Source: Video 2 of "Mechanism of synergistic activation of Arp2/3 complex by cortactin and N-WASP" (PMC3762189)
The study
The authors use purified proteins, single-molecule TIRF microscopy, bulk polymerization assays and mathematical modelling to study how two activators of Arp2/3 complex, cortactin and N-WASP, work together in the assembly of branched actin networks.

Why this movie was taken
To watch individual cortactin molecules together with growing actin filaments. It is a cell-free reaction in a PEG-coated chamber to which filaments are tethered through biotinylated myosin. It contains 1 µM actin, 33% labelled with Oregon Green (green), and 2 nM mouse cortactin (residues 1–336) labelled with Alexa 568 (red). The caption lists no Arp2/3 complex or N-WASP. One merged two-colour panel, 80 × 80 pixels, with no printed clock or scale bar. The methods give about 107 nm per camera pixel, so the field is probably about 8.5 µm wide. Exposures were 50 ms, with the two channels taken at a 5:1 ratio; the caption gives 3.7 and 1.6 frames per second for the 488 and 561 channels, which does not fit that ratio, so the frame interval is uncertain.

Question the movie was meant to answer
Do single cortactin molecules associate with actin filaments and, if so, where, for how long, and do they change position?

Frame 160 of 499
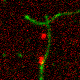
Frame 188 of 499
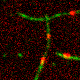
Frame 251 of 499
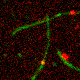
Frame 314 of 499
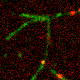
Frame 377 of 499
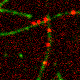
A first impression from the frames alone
Cortactin returns to the same arm site after an absence. Frames: a spot sits on the distant arm at 100 and 114 and is absent at 129, 143, 157 and 171. A spot is back by 185 at nearly the same position relative to the immobile actin dots, and stays to 499. The notes treat these as a brief newcomer and a separate long-lived molecule and do not compare positions. Inference: this may be a preferred site (lattice defect, myosin tether, strained actin), a long dark state of one molecule, or a surface feature under the filament. It bears on whether landing is random along the lattice.

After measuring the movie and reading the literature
Cortactin spot returns near, not exactly on, site
At one place on one actin filament a glowing cortactin spot flickered, stayed faintly visible while seemingly gone, and was followed by a long-lived spot probably a few tens of nanometres away, so a special binding site is not shown.

The tests that would settle this, dye fixed to glass and many anchored filaments without Arp2/3, are not among the paper's movies. What follows rests on one site of one filament.

The question is whether cortactin lands at random on plain actin or returns to favoured places. The going and coming is real. The site is empty to frame 97, lit in 98-107, dark for four frames, lit in 112-123, mostly dark to 175, then lit to the end. The reader missed the first gap. The long gap is not empty: averaged frames show a residue of about 12% of full brightness, absent before frame 98 and along the rest of the arm, and frame 159 holds a one-frame flash. Among five vacated sites that could be tested, only this one has a residue, and it fades before the last spot appears.

Position was the reader's own criterion. The first two episodes agree to 0.01 +/- 0.07 pixel; the last begins 0.22 +/- 0.05 pixel to the left, while the arm and dots drifted to the right. Corrected, the offset is about 27-63 nm by the three dots and 85 nm by the arm's own actin, beyond the later spot's wobble in three of three dot corrections. The references disagree by up to half a pixel, and with one of them the residue too lies off the original site. So exact return is not shown for the long gap, but a small slip of one molecule is not excluded.

I favour one flickering molecule followed by a second landing close by, at about 45%. One result speaks against it: other static spots, the last spot here included, show no dropouts in 542 frames, against 4 of 26 at this site. Blinking is thus not the habit of this dye here, and brief repeated visits to a sticky stretch remain possible. Brightness does not help, because the first two episodes differ from each other. A nearby landing alone needs no special site; I put such a coincidence at about 10%.

Same-position returns are in excess in three of three other movies, but those have branch junctions, where the paper reports a 160-fold faster on-rate. The paper calls side binding static, with a 20 s lifetime, and does not discuss returns. Its Figure 6B seems to picture similar recurrences. If such gaps are not bridged, one residence counts as several; unchanged lifetimes at higher laser power argue against a large effect.

Seen: three episodes, residue, offset. Untested: dye state, molecule identity and cause.

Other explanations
(1) One molecule with a long dark state throughout, about 22%. For: residue and flash. Against: offset; 0 dropouts in 325 later frames at the site; Fig 6-S1B's two traces (2 of 2) have no long dark state before bleaching. Alexa 568 photoswitches, but that was shown at kW/cm2 in a switching buffer.
(2) Preferred stretch of filament or tether with repeated visits, about 15%. For: other molecules do not blink, a variable residue and flash could be brief visits, and same-position returns are in excess. Against: the last position is offset; nothing landed there in frames 1-97; one site only.
(3) Surface feature under the filament, about 8%. For: jitter only about 0.16 px, no correlation with filament y, -0.3 to 0.13. Against: no signal before 98. Weakly tested, as arm and glass barely move apart.
(4) Separate random landings for all three, about 10%. My estimate for one landing within half a pixel of the last arm site on about 115 px of filament is 1%; for two landings and six vacated sites about 10%. Chance easily covers episode 3, less easily episode 2.

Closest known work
Nearest: PMC3762189 (source, opened): same reaction; Fig 6B seems to picture similar recurrences, not analysed. Left as new here: positions fitted across one return, the residue, and the offset, at one site. PMC3762362 (opened, passages): companion Arp2/3-WASP single-molecule study that adds triplet quenchers to suppress blinking; same hazard, other proteins. PMC7426933 (opened, passages): Alexa 568 photoswitching, much stronger light and other buffers. PMC6057921 (opened, passages): Abp1 on filament sides and junctions; no same-site returns in the passages read. PMC7688639 (opened, passages): CH1-CH2 mutants sense filament conformation; no local site in the passages read. PMC6287813 (opened, passages): tropomyosin nucleation random on both filament sides.

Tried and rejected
Spliced or repeated frames: rejected; every red frame differs, green refreshes every fifth frame. Green bleed-through: rejected; site green flat at 36-40 while red switches. Site and junction spots vanish together at 124: no change in field mean or noise, so no focus or laser drop; cause unknown, probably coincidence. Spot against filament motion as a surface test: inconclusive. Speckle alone as reference: noisy, +/- 0.1-0.2 px. Brightness as identity: rejected, since episodes 1 and 2 already differ. Faint-actin spots in Videos 3-5 as stuck-dye control: too few and not surely off-filament; some do return after gaps. Blinking as a general property of spots here: not supported, 0 of 542 frames.

